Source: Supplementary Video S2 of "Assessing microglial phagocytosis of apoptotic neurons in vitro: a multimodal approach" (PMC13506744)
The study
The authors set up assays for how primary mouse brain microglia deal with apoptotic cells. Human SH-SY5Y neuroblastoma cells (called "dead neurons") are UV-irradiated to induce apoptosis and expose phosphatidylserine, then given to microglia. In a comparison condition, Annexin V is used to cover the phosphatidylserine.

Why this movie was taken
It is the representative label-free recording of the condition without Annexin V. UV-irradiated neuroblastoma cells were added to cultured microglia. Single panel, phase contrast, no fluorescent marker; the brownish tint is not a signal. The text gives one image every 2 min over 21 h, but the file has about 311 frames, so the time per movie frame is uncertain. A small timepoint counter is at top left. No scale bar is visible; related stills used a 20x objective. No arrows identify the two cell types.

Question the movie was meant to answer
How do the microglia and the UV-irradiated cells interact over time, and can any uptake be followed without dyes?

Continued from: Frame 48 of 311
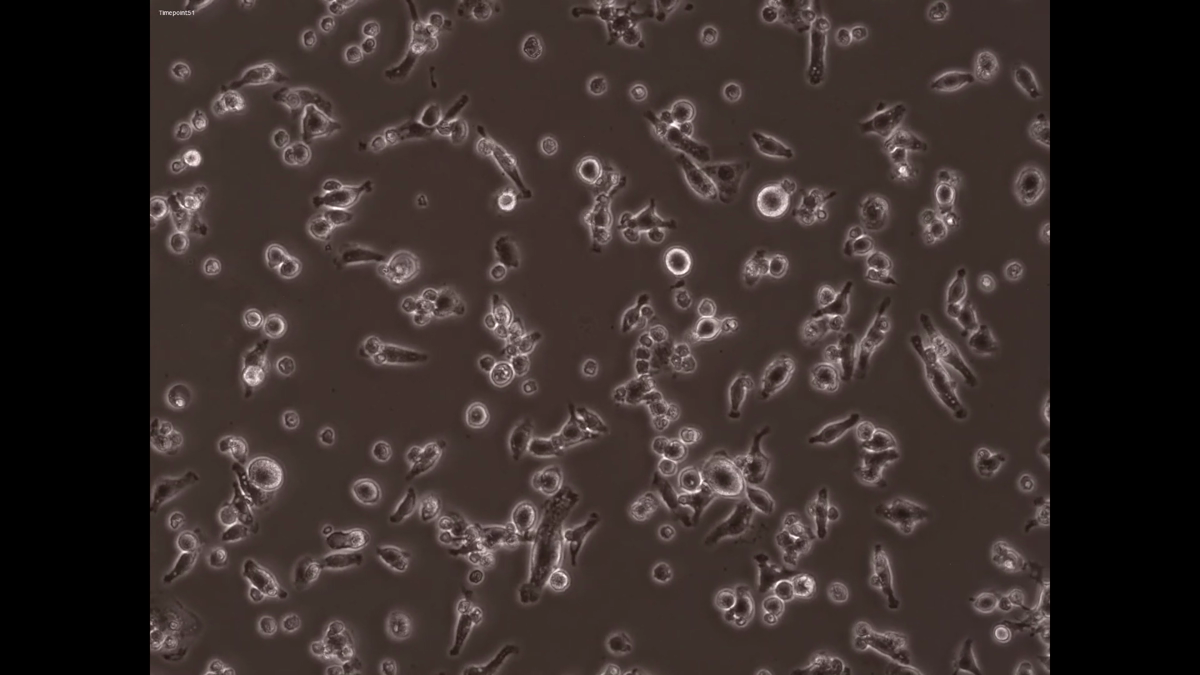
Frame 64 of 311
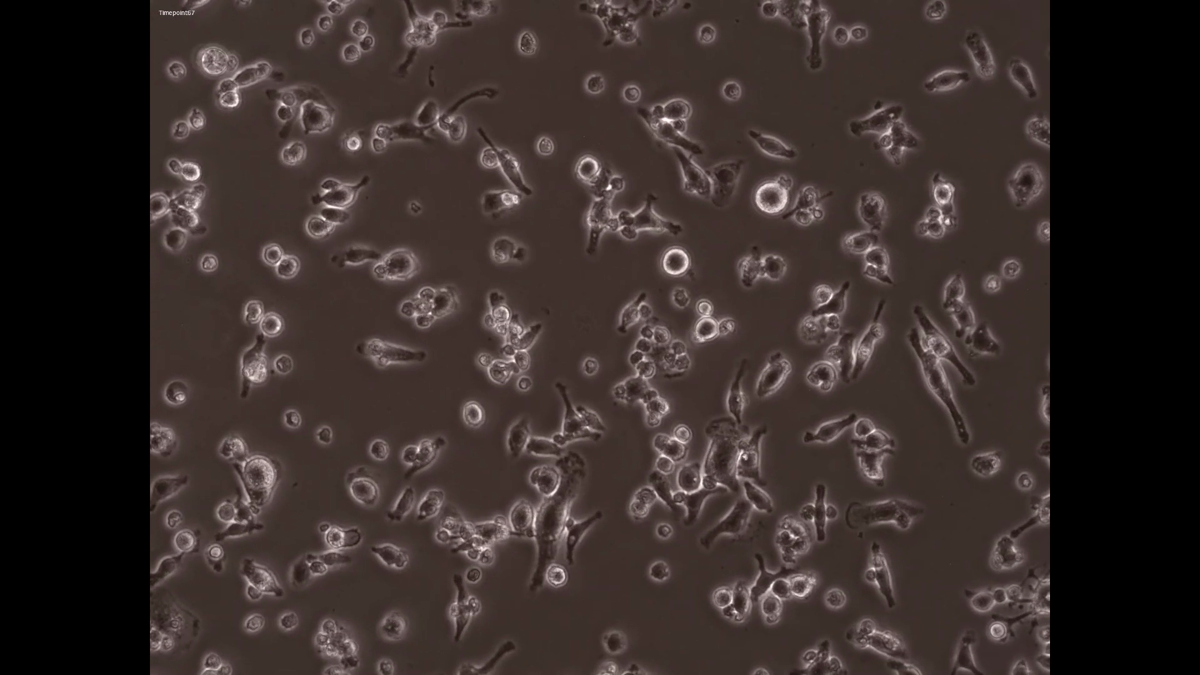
Several cells are now spreading and polarising, the behaviour of living, probably phagocytic cells. A large round granular cell in the crowded central cluster progressively lost its halo, became angular and pushed out a frilled margin. This fits Rac-driven ruffling with new adhesion, so it was probably a phagocyte rather than a swollen dying target, although surviving neuroblastoma cells could also spread. The bright round cell at a spindle's tip likewise flattened into a darker, elongated cell, so the spindle had not captured an inert target. An isolated cell formed a broad, curved leading edge, consistent with migration.

The body captured by the upright spindle is outlined again at its flank from early in the interval, which argues against a completed meal: the target was pulled in and held, not enclosed. A dark cell gives another uptake candidate: a small round body at its end drew in, then overlapped it as the dark cell rounded. Cup closure would explain this, but so would overlap. The columnar cell's bright body looks duller and broader only at the end of the interval, which is too brief to call enclosure. The round cell at the ragged column's base stays outlined, probably still only tethered. Digestion is not shown.

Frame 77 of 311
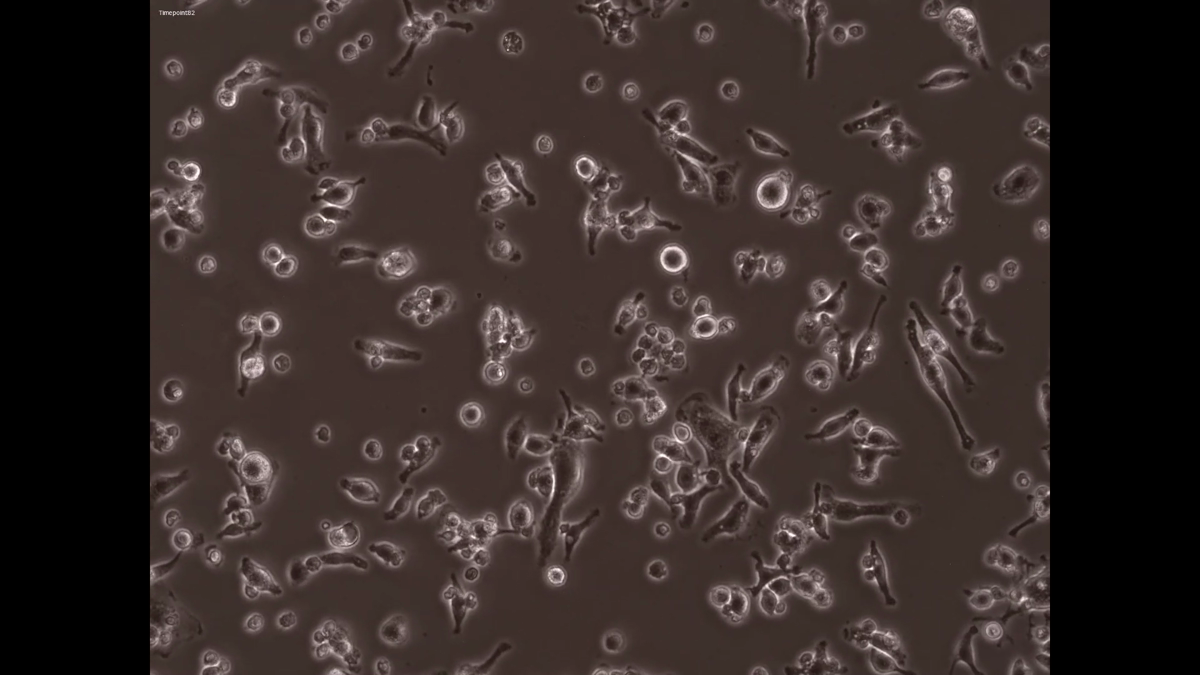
The probable microglia are now in a strong phase of spreading and polarising, which carries them into new contacts without a clear engulfment. In the crowded central cluster, the frilled cell fanned outward into a broad, dark lamella, consistent with Arp2/3-driven actin growth and fresh adhesion. The cell with the broad curved edge stretched until it met a neighbouring spindle, and the contact held. Near it in behaviour, a rounded cell in an upper group steadily lengthened past a small round cell and put out a ruffled foot; the small cell stayed outlined at its flank, so it was contacted rather than swallowed.

Retraction balances this. One long, thin process shortened stepwise while its cell body stretched the other way, as expected when myosin contraction withdraws one protrusion and another grows.

The uptake signs do not hold. The columnar cell's dulled body is bright and fully outlined again, and the upright spindle's captured body still sits outlined beside it. A large granular round cell that had arrived beside one spindle was gone within three frames, so at least some are loosely attached drifters. The round cell at the ragged column's base also remains outside, showing that lasting contact need not lead quickly to uptake.

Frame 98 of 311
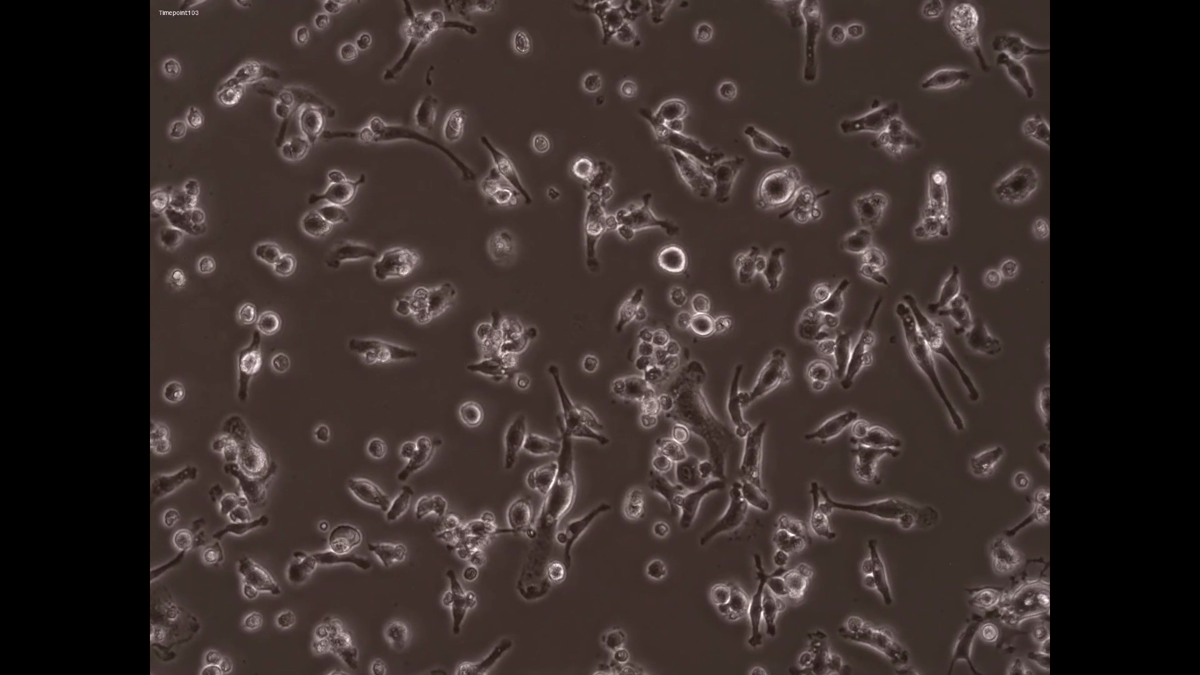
The probable microglia are still extending and retracting, and one long-standing contact was broken and remade. The ragged column first drew its lower end back, opening a gap to the round cell at its base, then grew a broad, dark foot that touched the round cell midway through the interval and spread past it. The round cell kept its place throughout, so the phagocyte did the moving, through actin-driven protrusion after retraction. The column had also reached past this cell earlier in the movie, so the new advance is not a step toward uptake, and the target's bright rim persists. In a small upright cell, a bright body that had projected from the tip now sits within the smooth outline, a candidate limited by overlap. In the dark cell, by contrast, the small body is partly outlined again, which weakens that candidate.

Elsewhere, a spindle steadily grew a long, curved process past an oval cell and left it behind, so contact does not guarantee capture. The frilled cell's fan lengthened toward the small-cell cluster, as in polarised migration. One large round cell gradually lost its halo without spreading, possibly from membrane failure or partial flattening. A second large granular round cell, long unchanged, put out a dark, frilled lobe in the last frames, as a living cell beginning to spread would. Digestion remains unshown.

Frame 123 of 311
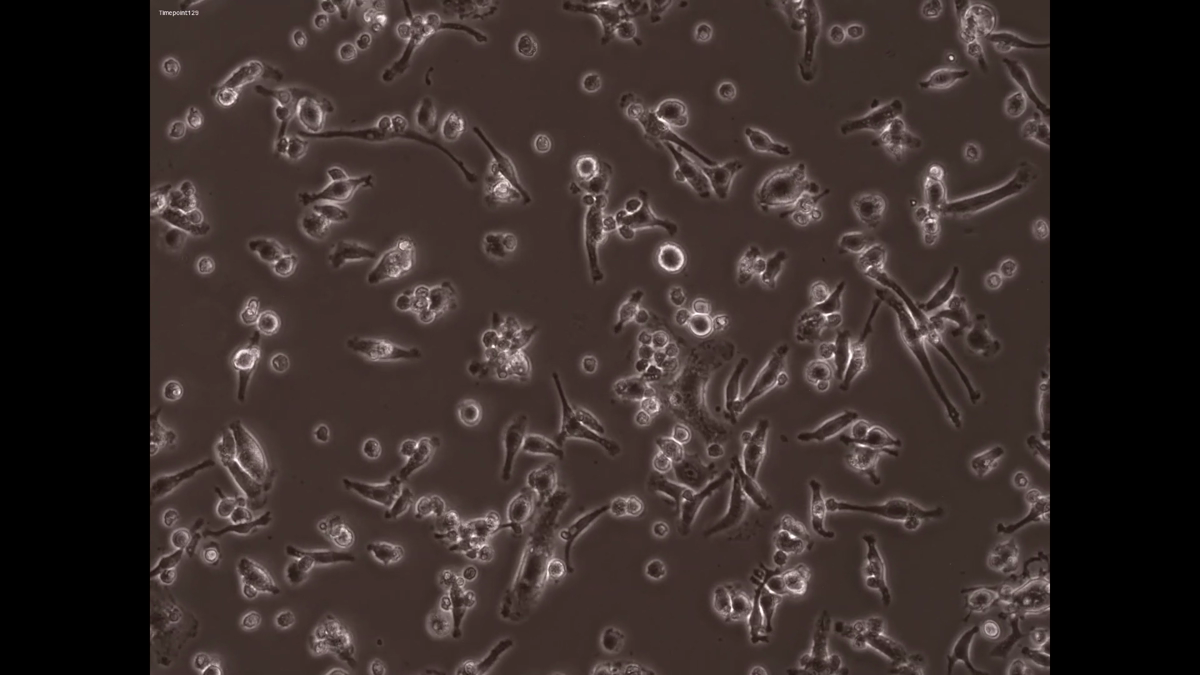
The probable microglia are migrating and stretching over their targets more than ingesting them, and more of the large round cells prove to be alive. The ragged column drew in the long upper end that had reached its triangular neighbour and became a straighter cell, as expected when the front advances and myosin contraction retracts the rear. The round cell stays bright-rimmed at its flank, so the lamella probably slides past it. The small upright cell's bright body again bulges from its tip, which weakens that uptake candidate too.

Search is directional: an isolated oval cell lengthened steadily until one end met the upright cell. A long spindle likewise extended to a small-cell group. Chemotaxis is possible but untested.

The second large granular round cell stretched within a few frames into a broad column. The one that had lost its halo became broader and, late in the interval, put out dark, ruffled tabs at its margin, so both look like living cells spreading rather than targets swelling before lysis. A round cell beside a spindle drew in a large, pale bleb and now looks compact. It has pushed out and withdrawn such blebs repeatedly, which fits a cortex that tears and is repaired by actomyosin, so its shrinkage here is not evidence of fragmentation or digestion.

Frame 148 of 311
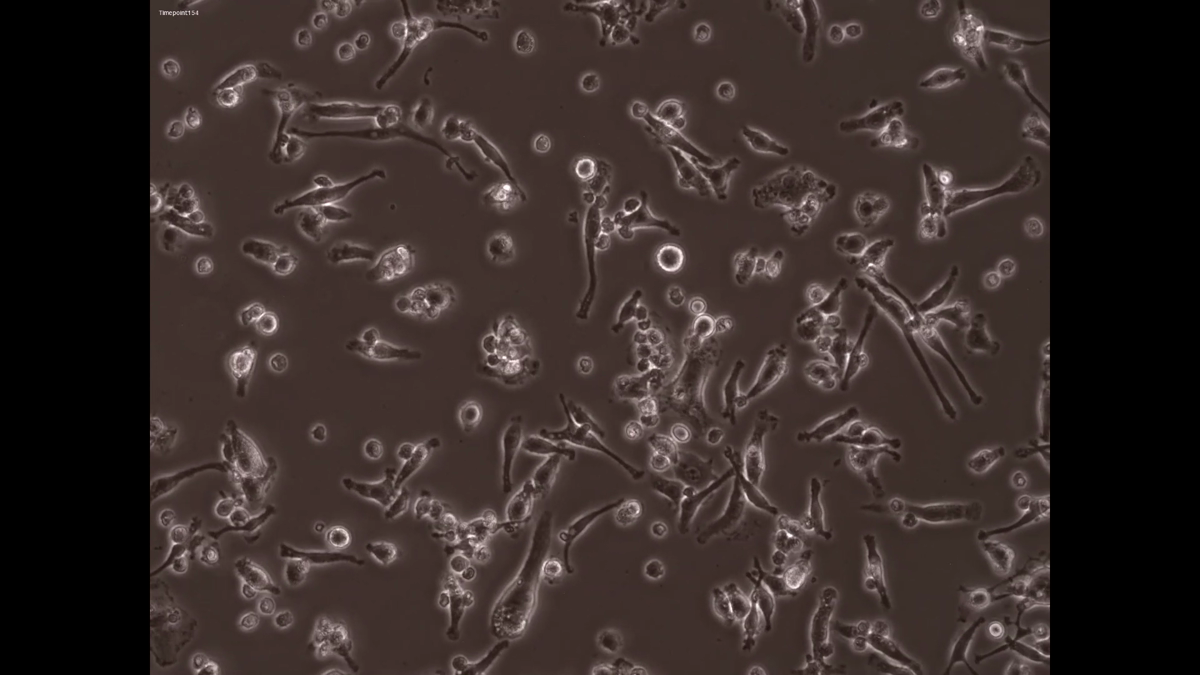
The probable microglia are elongating and shifting their contents forward, while their contacts still look like surface attachment. The ragged column drew its upper part into a thin tail, and its lower end swelled into a smooth, granular bulb. This fits myosin contraction at the rear pushing cytoplasm forward. The round cell stays bright-rimmed beside the narrowed neck, which further favours tethering over engulfment.

On the isolated lens-shaped cell, one of the two bodies lying over its middle moved stepwise to its edge and became an outlined small cell. Expulsion is possible, but a body rolling off the surface is simpler, since the same cell has carried bodies at its edge and over its middle by turns.

A bright oval cell beside a long spindle stretched into a column along it, so it was probably a live phagocyte. Another spindle steadily lengthened its free end. The columnar cell shortened its tail, so that it and its bright body now form one teardrop; enclosure, or two cells contracting together, could look like this.

The large round cell that had put out ruffled tabs lost the rest of its bright rim early in the interval and flattened into a broad, bubbly mass. Ruffles working at both ends favour a vacuole-filled cell spreading over membrane failure. The blebbing cell rounded into a smooth, bright-rimmed sphere. Digestion is not shown.

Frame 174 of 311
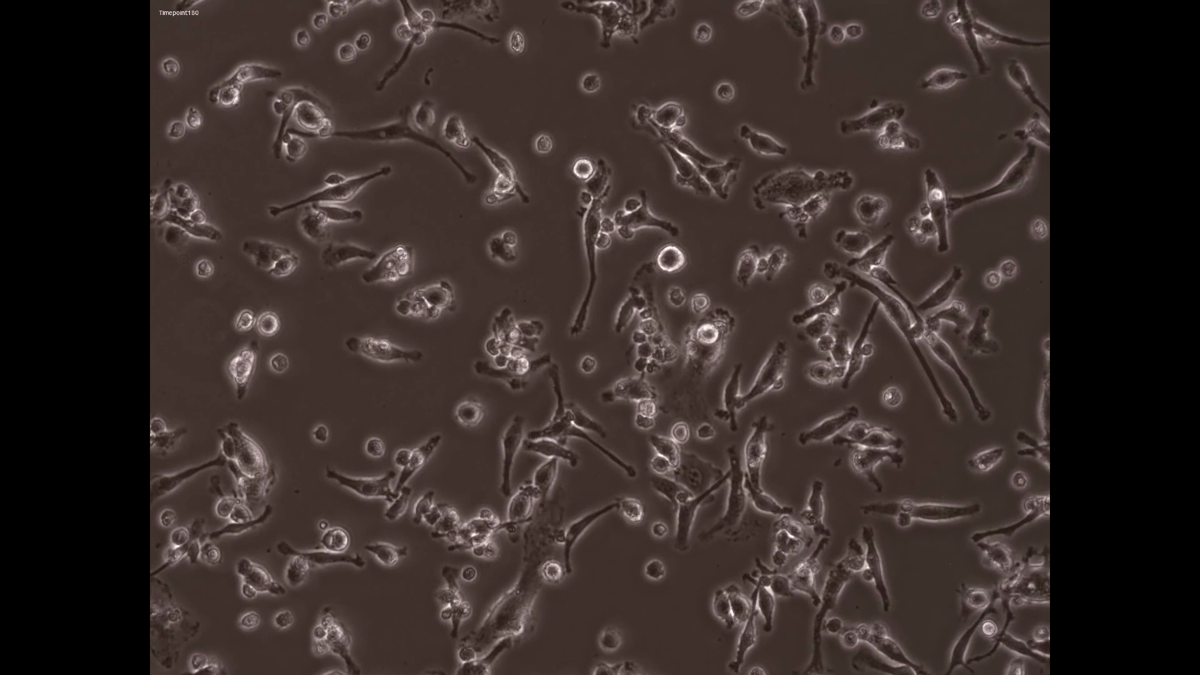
The probable microglia are remodelling reversibly, and one formerly doubtful cell now looks clearly alive. The flat, bubbly mass lengthened steadily with a ruffled end, as expected of a vacuole-filled cell spreading and polarising rather than one whose membrane has failed. Beside the long spindle, the columnar cell that had stretched along it shortened progressively into a large, bright-rimmed oval, consistent with adhesion loss and cortical contraction; mitotic rounding is possible, but no division is seen.

The ragged column's bulb flattened into a frilled sheet while its round partner stayed bright-rimmed and in place, again favouring tethering. In the central cluster, the frilled cell's lower fan thinned as its upper margin gathered around a bright round cell. This could be a cup, or simple overlap.

A branched cell pushed a long process to the edge of a small-cell clump, fitting search. On the isolated lens-shaped cell, the edge body moved back over the cell, stood out at the margin once more, and then overlapped it again, leaving a smooth spindle at the end. Because this loss of outline reversed within the interval, it is overlap rather than a new uptake candidate. A small unengulfed round cell near the central cluster turned lobed and became round again, so reversible blebbing, not fragmentation, explains its shape.

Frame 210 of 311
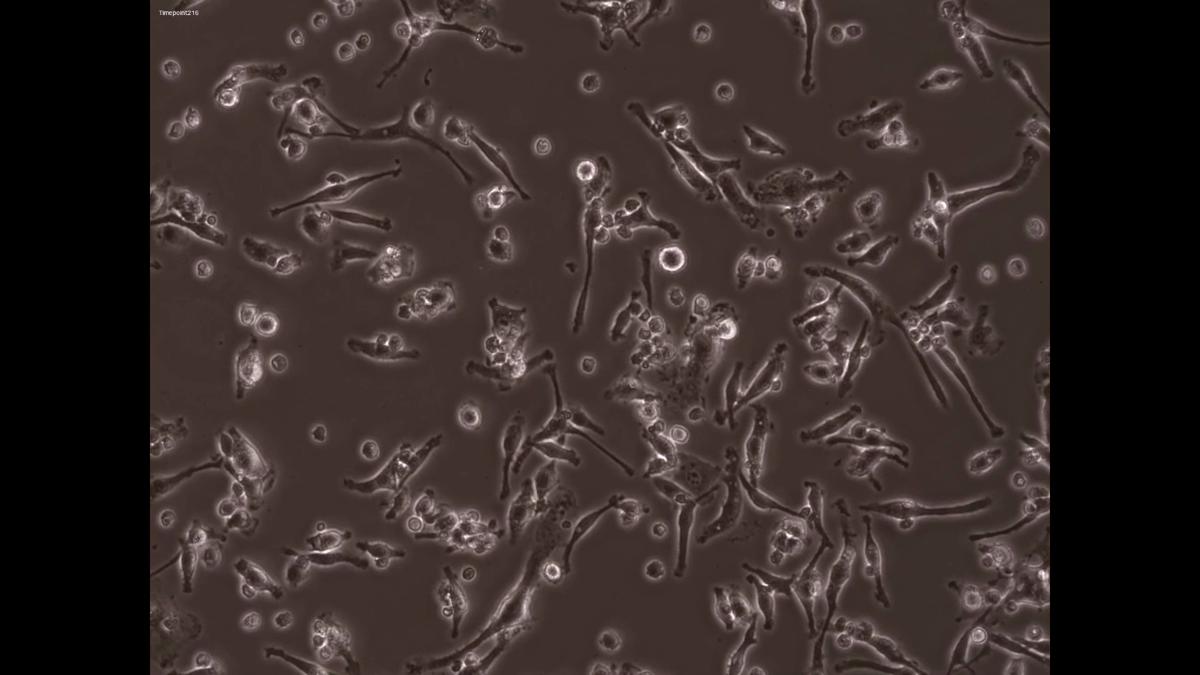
The probable microglia are reworking their contacts, and two uptake candidates have weakened. On the isolated lens-shaped cell, the two bodies lost within the outline emerged stepwise and now sit, outlined, on its margin. No new round cell was seen arriving, so they were hidden rather than digested. In the central cluster, the bright round cell moved from within the frilled margin to its edge, which argues against a closed cup.

Where several spindles meet, small round bodies became visible abruptly midway through the interval and stayed clumped. The long, curved cell then narrowed and drew back, leaving a visible gap beside them. Myosin-driven retraction could have uncovered or dragged together bodies beneath it; drifting targets could also have stuck there.

The ragged column narrowed its lower, frilled part into a long spindle while a thin, granular sheet stayed spread at its upper end, so it is contracting at one end only. Its round partner remained bright-rimmed outside, again favouring tethering. The round cell that had blebbed repeatedly put out a pointed process late in the interval and began to flatten, so it is a living cell, not a dying target. A spindle in the upper group stretched until its neighbour touched the vacuole-filled cell, so the cells remain motile. Digestion is still not shown.

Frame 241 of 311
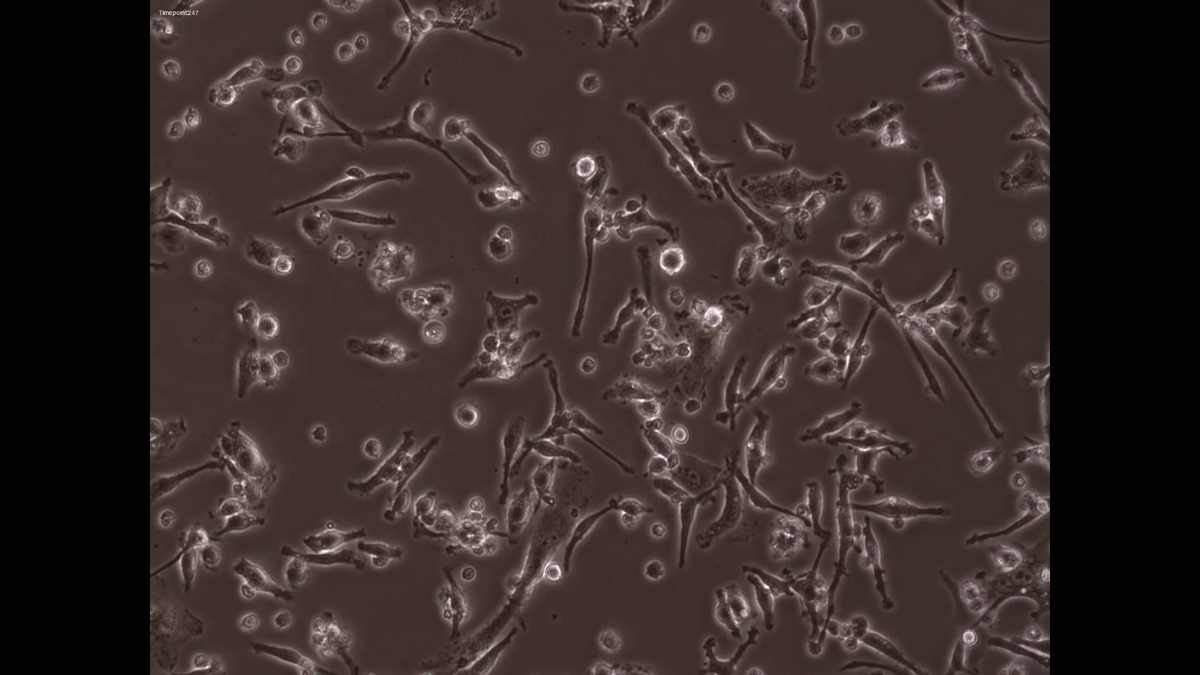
The movie's longest-standing cup-like contact now comes apart. The bright round body that had sat on the columnar cell since early in the recording slid to its flank, lost its bright rim and flattened beside it, while the column stayed spread. An engulfed target would not do this. The body was probably a living, rounded cell perched on its neighbour, although release of a poorly enclosed cell is possible.

The probable microglia are still searching, and one handles debris at its tip. An upright spindle lengthened steadily until it reached a granular body beneath two neighbouring cells; the granular mass then appeared on its tip and stayed there. Actin-driven extension followed by tethering would explain this, but the mass looks piled on the process, not enclosed. An adjoining horizontal spindle meanwhile shortened its free end, as in myosin-driven retraction.

The long, curved cell closed the gap beside the clumped bodies. Their outlines are less distinct, but the cell may simply cover them, just as the lens-shaped cell again overlaps its two bodies.

Contact can also end: the long arm beside an upright cell separated and shortened into a frilled cell of its own, while the small bodies stayed with the upright cell. A dark, spread cell next to a granular clump rounded up, then shrank among small dark fragments, probably dying. The ragged column's round partner remains outside.

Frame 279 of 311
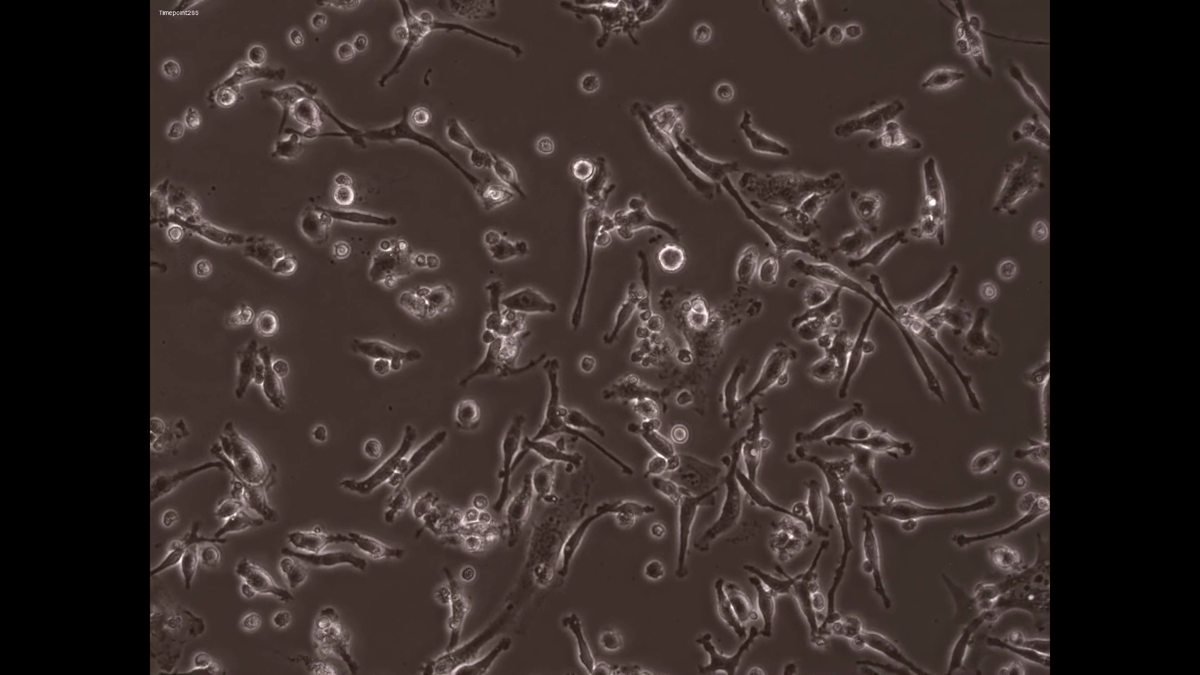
The ragged column's long-held round partner was lost without being eaten. After staying beside the column for most of the recording, it grew a fringe of small dark blebs, became granular, came off the column and was gone from view a few frames later. Late apoptotic blebbing with loss of adhesion would explain this; pulling by the column could have helped. A tethered target can therefore break up and float away before any cup closes.

The body that slid off the columnar cell has stretched into a spindle of its own, which confirms that it was a living, adherent cell.

Anchorage can fail fast. A long spindle carrying a small bump drew in its ends and became a bright sphere within about four frames, leaving a few fragments where its tips had been and keeping the smaller body at its side. Sudden adhesion loss with cortical contraction would explain this; mitotic or death-related rounding is possible, but no division is seen.

The horizontal spindle that had shortened its free end extended it steadily, while a long process in the large branched group drew back. On the lens-shaped cell, both bodies came out from the outline again and hang, outlined, beneath it. An upright cell became smoother as flank bodies lost their outlines and kept a compact bright spot: a candidate, but overlap has looked the same elsewhere.

